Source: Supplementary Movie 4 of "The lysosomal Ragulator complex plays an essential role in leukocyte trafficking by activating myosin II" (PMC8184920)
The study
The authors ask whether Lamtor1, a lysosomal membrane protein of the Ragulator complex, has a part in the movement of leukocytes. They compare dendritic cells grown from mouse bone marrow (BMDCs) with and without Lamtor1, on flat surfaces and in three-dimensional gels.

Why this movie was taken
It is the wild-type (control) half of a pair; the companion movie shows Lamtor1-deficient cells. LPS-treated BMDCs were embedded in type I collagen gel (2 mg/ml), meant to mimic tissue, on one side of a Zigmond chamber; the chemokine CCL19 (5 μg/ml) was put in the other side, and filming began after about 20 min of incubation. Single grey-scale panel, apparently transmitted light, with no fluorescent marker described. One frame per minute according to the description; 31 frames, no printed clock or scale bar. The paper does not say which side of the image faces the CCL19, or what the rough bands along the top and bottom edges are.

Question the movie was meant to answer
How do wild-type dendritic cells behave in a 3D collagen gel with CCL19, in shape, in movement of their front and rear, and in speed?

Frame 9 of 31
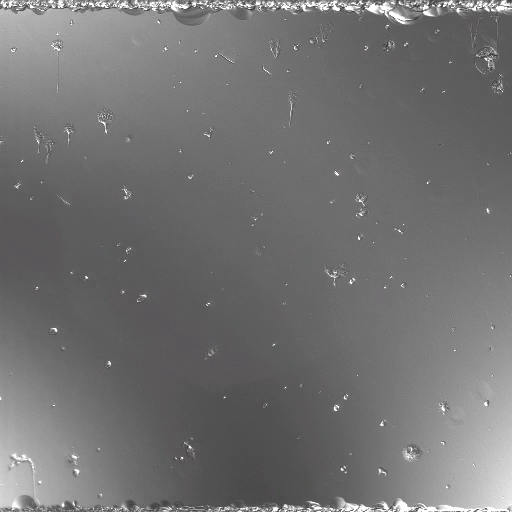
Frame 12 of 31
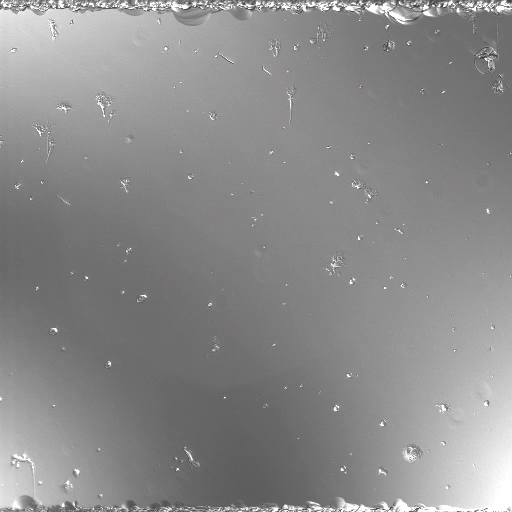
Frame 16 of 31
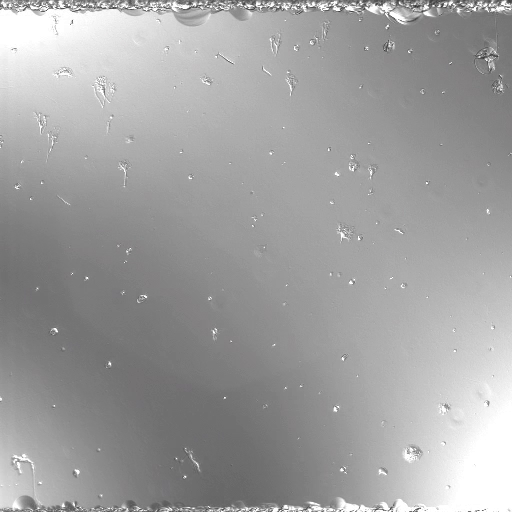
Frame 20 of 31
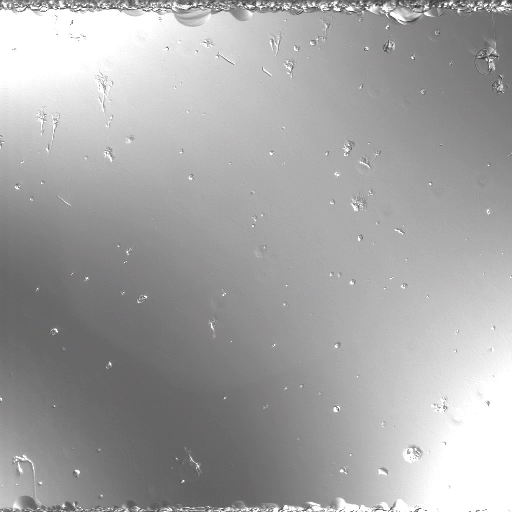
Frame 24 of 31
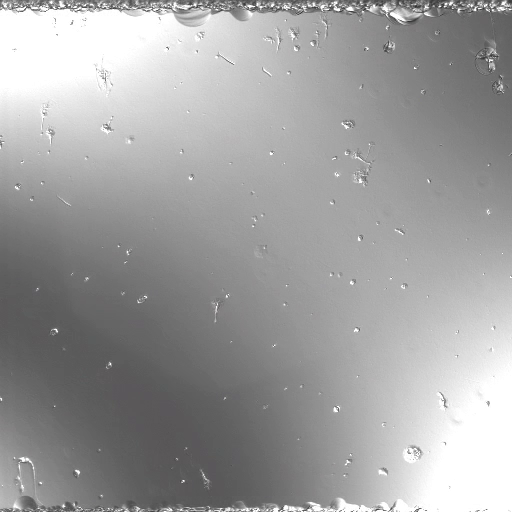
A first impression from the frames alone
A tiny object wakes up, wanders, meets the climbing dendritic cell, then appears to be displaced several cell lengths the other way. Seen: a speck far smaller than the dendritic cells holds still in frames 1-6. From frame 7 it shifts back and forth and drifts sideways by about one dendritic-cell length up to about frame 23. The small branched cell climbs to it, and in frames 27-28 the speck lies at that cell's tail. In frame 29 a bead sits free below the tail with a faint trail. In frame 30 no bead is seen there, but a similar speck lies roughly three cell lengths lower, and it shifts slightly again by frame 31. If it is one object, it moved several times faster in that minute than any dendritic cell here. Inference: it could be a small motile leukocyte carried over in the marrow culture, a cell fragment, or loose debris recoiling when the dendritic cell released its tail. The notes treat specks as inert debris. Identity across frames 28-30 is the weak step.

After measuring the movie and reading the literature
Speck freed beside a dendritic cell drifts away
A speck jittering in a collagen gel was met by a climbing dendritic cell and then moved the opposite way far faster than the cells crawl, probably because it came loose and drifted as a few other loose particles in the same chamber setup did.

What caused this drift is untested: no flow was measured, depth is unknown, and the central event was seen once. What follows separates what is seen from what is inferred.

Seen: a small speck jitters, then from frame 7 wanders more strongly, its mean step rising from 0.9 to 3.2 px/min. The image drifts by no more than 0.25 px per frame and a faint speck beside the path stays put, so this is not focus, stage or stretching gel. The wandering is close to diffusive, with a weak sideways trend. A particle shaking in a soft pocket and a feebly crawling small cell both fit. One compact cell elsewhere does crawl, climbing 96 px, but this speck does not climb.

Seen: the dendritic cell's front meets the speck in frames 24-26 and its tail tip is on it in frame 28. The speck then moves 18, 59 and 8.5 px in successive minutes, mainly downwards. Size and surroundings support one object, though one-minute sampling leaves perhaps 15% doubt.

Seen: the encounter is not needed for such jumps. One smaller dot in the same movie makes three large hops straight down, with rests between. In the knockout movie, specks below a cell descend in steps. With each particle used once, lost-and-found hops run down, up, right and left 10, 2, 4, 4 in Movie 4 and 12, 4, 3, 1 in Movie 5, against about 3 and 5 downward by chance (p=0.0005 and 0.0015). For hops over 30 px the excess persists but is weaker in Movie 5 (p=0.03).

Against a general current: 105 of 127 small tracks barely move, and this speck wandered for 20 minutes without being swept away. Drift would have to act only on unattached particles or in one layer.

Inferred: downward is away from CCL19, so loose material is probably carried down the chamber, and the passing cell may have released this speck. I give passive drift about 65%. Recoil alone fits poorly because the second minute was fastest; flow and settling cannot be separated.

The paper's Figs 1 and 2 and the searched text and supplements do not mention it. Reviews of bridge chambers already warn of variable gaps and of flow from bubbles or pressure. So this is a real but ordinary event, useful mainly as a caution to check such chambers with tracer beads.

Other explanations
1. Small motile leukocyte moving itself. For: pre-contact steps of 3 px/min; one compact cell (area 76) climbs 96 px at 6.2 px/min, maximum 10.9. Against: 59 px in a minute is over five times that maximum; the speck shows no elongation and no climb. About 12% for the displacement, about 40% for the wandering.
2. Elastic recoil at tail release. For: onset within a minute of tail contact. Against: 18 px then 59 px, where recoil should be fastest first; neighbours still. About 8% as the carrier; it remains possible as the trigger.
3. Different objects in frames 29 and 30. For: one-minute sampling, contrast change. Against: size match and sole new compact object. About 15%.
4. Thermal motion in a soft or fluid pocket, for the wandering only. For: near-linear squared displacement at short lags. Against: no pocket is clearly seen and the scale is uncertain. About 45%.
5. Gel pulled by the DC, for the wandering. Against: stationary speck beside the path. Under 5%.
6. Stage or focus artefact. Rejected.

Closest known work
Nearest opened: PMC3001854 (passages). Same kind of bridge chamber; says the gap is too small for fluid flow, yet that the Zigmond coverslip springs make the gap variable and gradients unpredictable. No particle drift reported in the passages read.
PMC3118187 (passages): air bubbles induce flow that disturbs gradients and plugs are used to prevent evaporation-driven flow; different chamber.
PMC10651737 (passages): leukocytes moving upstream, including macrophages against interstitial flow; flow there is an established variable, here it is only inferred.
PMC5531556 (passages): several myeloid stages in GM-CSF marrow cultures, so a small non-DC cell is plausible.
PMC7231302 (abstract only): flow-free gradient chambers.
LEFT AS NEW: only that loose specks hop predominantly away from CCL19 in this paper's two wide-field 3D movies, with one freed beside a DC tail.

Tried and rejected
Rejected: stage or focus drift, local gel strain, upward chemotaxis of the speck. The first directional count reused particles and had no null; it is replaced by the one-to-one shuffled test, which lowered Movie 5's count from 14 to 12. Two long-jump pairs in a check, (359,238) to (346,352) and back, appear to be detections merging and were not used. Scale could not be calibrated from Movie 4, so speeds are in pixels. That the small dot also left (231,342) in frames 28-29 is a single coincidence and is not used as evidence.

